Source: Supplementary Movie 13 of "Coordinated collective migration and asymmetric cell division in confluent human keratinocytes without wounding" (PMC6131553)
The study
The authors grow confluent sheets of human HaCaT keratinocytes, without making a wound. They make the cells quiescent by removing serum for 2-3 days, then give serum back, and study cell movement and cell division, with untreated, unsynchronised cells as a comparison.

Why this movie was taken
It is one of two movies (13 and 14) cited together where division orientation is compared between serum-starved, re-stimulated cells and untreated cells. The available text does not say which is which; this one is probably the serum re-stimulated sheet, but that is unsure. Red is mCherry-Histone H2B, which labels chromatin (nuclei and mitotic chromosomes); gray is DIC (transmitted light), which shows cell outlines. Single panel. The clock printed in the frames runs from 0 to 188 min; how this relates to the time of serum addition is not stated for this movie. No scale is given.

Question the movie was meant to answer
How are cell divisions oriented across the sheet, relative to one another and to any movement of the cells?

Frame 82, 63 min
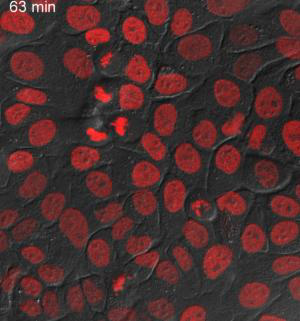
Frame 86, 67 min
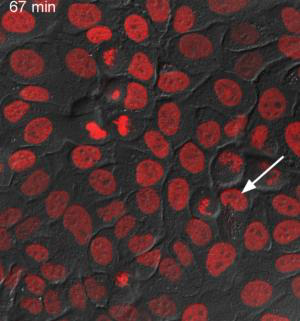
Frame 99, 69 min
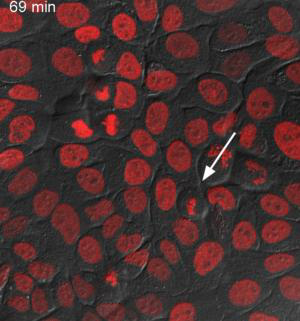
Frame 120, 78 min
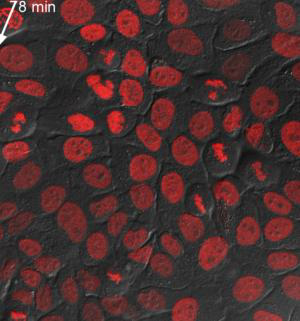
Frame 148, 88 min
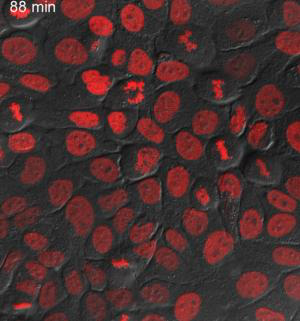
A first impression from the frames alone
A lobed daughter nucleus sheds chromatin beads about 100 min after anaphase. Seen: at 63-69 min this sister set has a side arm pointing toward its partner. The nucleus re-forms lobed while its sister becomes a smooth ellipse. A bump appears near 147 min, and by 161-188 min two or three separate H2B specks lie in a line off one corner. Known: lagging arms and bridges can yield lobed nuclei and micronuclei. The delay is unusual: the material seems to leave the nucleus in interphase. Alternatives are a micronucleus moving into focus or a fragment left along a cell border.

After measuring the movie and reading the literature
Chromatin beads appear beside a lobed daughter nucleus
In one dividing skin cell, two small beads of chromatin became visible beside one misshapen daughter nucleus about an hour and a half after division, just as it moved away from its sister; they may be leftovers of a faulty division or a nuclear bud, both already known.

The origin of the beads could not be tested: the movie offers no separate z-planes, no lamin, BAF or centromere label and no control movie fine enough to use. What follows is one nucleus of one followed sister pair.

The observation itself is real. In this serum-restimulated HaCaT sheet a cell enters anaphase at about 51 min. Its right-hand chromosome set carries a side arm toward its sister at 63-69 min, then forms a lobed nucleus while the sister becomes a smooth ellipse. No separate chromatin is resolved beside it at frames 139-220. At about 143-148 min a faint dot and a corner bump appear, and later two beads, doubtfully three, lie in a line off the upper-left corner. Signal in that sector rises from 1.5 to 6.2% of the nuclear body.

The inference that chromatin leaves the nucleus in interphase is not established. The beads appear just as the sister nuclei part: the gap is 5.5 px before, 10.7 px at onset and 20.8 px at the end. In a 5 px gap, glow from both nuclei would hide a small body; the same sector was intermittently bright earlier for that reason. Signal balance does not decide. The nuclear body loses 5% after onset but only 1.6% against the pre-onset value, and local total signal rises at onset, as does the sister's. Focus remains open: a neighbouring metaphase plate vanishes from this projection for several frames. The distal bead is discrete almost from the start and meets a DIC cell border, favouring a bridge or lagging-arm remnant over gradual pinching.

My order is: a segregation remnant uncovered or drawn out as the sisters separate (50%), interphase budding (22%), a micronucleus entering focus (20%), other debris (7%). The link from early arm to late beads is inferred. One other cell in the field shows an anaphase bridge or laggard and a neighbouring lobed nucleus carries a lasting bud. None of three other movies shows the full sequence, but none tests its absence. My automated comparison with other nuclei failed for lack of specificity.

The paper does not report it; Fig. 4 and Supplementary Fig. 5, which show this experiment, deal with division polarity (text and supplements). The nearest paper, PMC2851613, already films bridge-remnant buds, buds rising from interphase nuclei up to 10 h after mitosis, and in-line bridge-derived micronuclei. Serum-associated budding and interphase bridge breakage are also published. What is left is a single unlabelled example whose onset coincides with sister separation.

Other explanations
1) Interphase budding/extrusion without a bridge: 22%. For: not seen, then bump and beads; published late buds. Against: no cytoplasmic bleb evident in DIC; distal bead discrete almost from the start; nuclear loss against the pre-onset value is only 1.6%.
2) Pre-existing separate micronucleus entering focus: 20%. For: the projection (8-12 slices) is shallow enough to lose a neighbour's whole metaphase plate at frames 60-64; local total signal rises at onset. Against: the sister's signal rises equally, and the beads persist for 40 min.
3) Debris or a fragment of another cell at the border: 7%. For: the distal bead meets the border. Against: the beads travel with this nucleus over about 15 px.
4) Compression/display artefact: about 1%; present in dozens of distinct frames.

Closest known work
Nearest: PMC2851613 (opened). HeLa H2B-GFP time-lapse under hydroxyurea: of 344 buds, 29% bridge remnants just after mitosis, 28% at the end of mitosis without visible bridge, 43% long after mitosis by protrusion of the interphase nucleus (example at 10 h); a few convert to micronuclei; bridge-derived micronuclei lie in line. Same: late appearance and linear beads. Differs: HeLa, replication stress. Left as new: only one unlabelled instance in an undrugged, migrating HaCaT sheet, timed with sister separation.
PMC3206950 (opened): COLO 320DM; interphase budding with membrane blebbing, induced within 1-10 min by fresh serum. Differs: obvious blebs, tumour cells with double minutes; here serum was given 25 h before imaging.
PMC7347108 (opened): induced chromosome bridges persist about 10 h into interphase and break through actomyosin force, leaving stubs. Differs: no bridge visible here.
PMC9788386 (opened): micronucleus assay in HaCaT, with background in untreated cells; no live timing.
PMC7502055 and PMC8505897: search results only, not opened.

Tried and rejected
Automated off-body speck and rim-sector screens across nuclei gave mostly neighbour-edge false positives and give no frequency or specificity. Signal conservation was tried as a test of release and does not decide. Red-minus-green images are blocky from colour subsampling, so the red channel was also checked. Tracing beads before frame 227 failed; edge glow in a 5 px gap would hide them. Movie 14 was too coarse as a control.

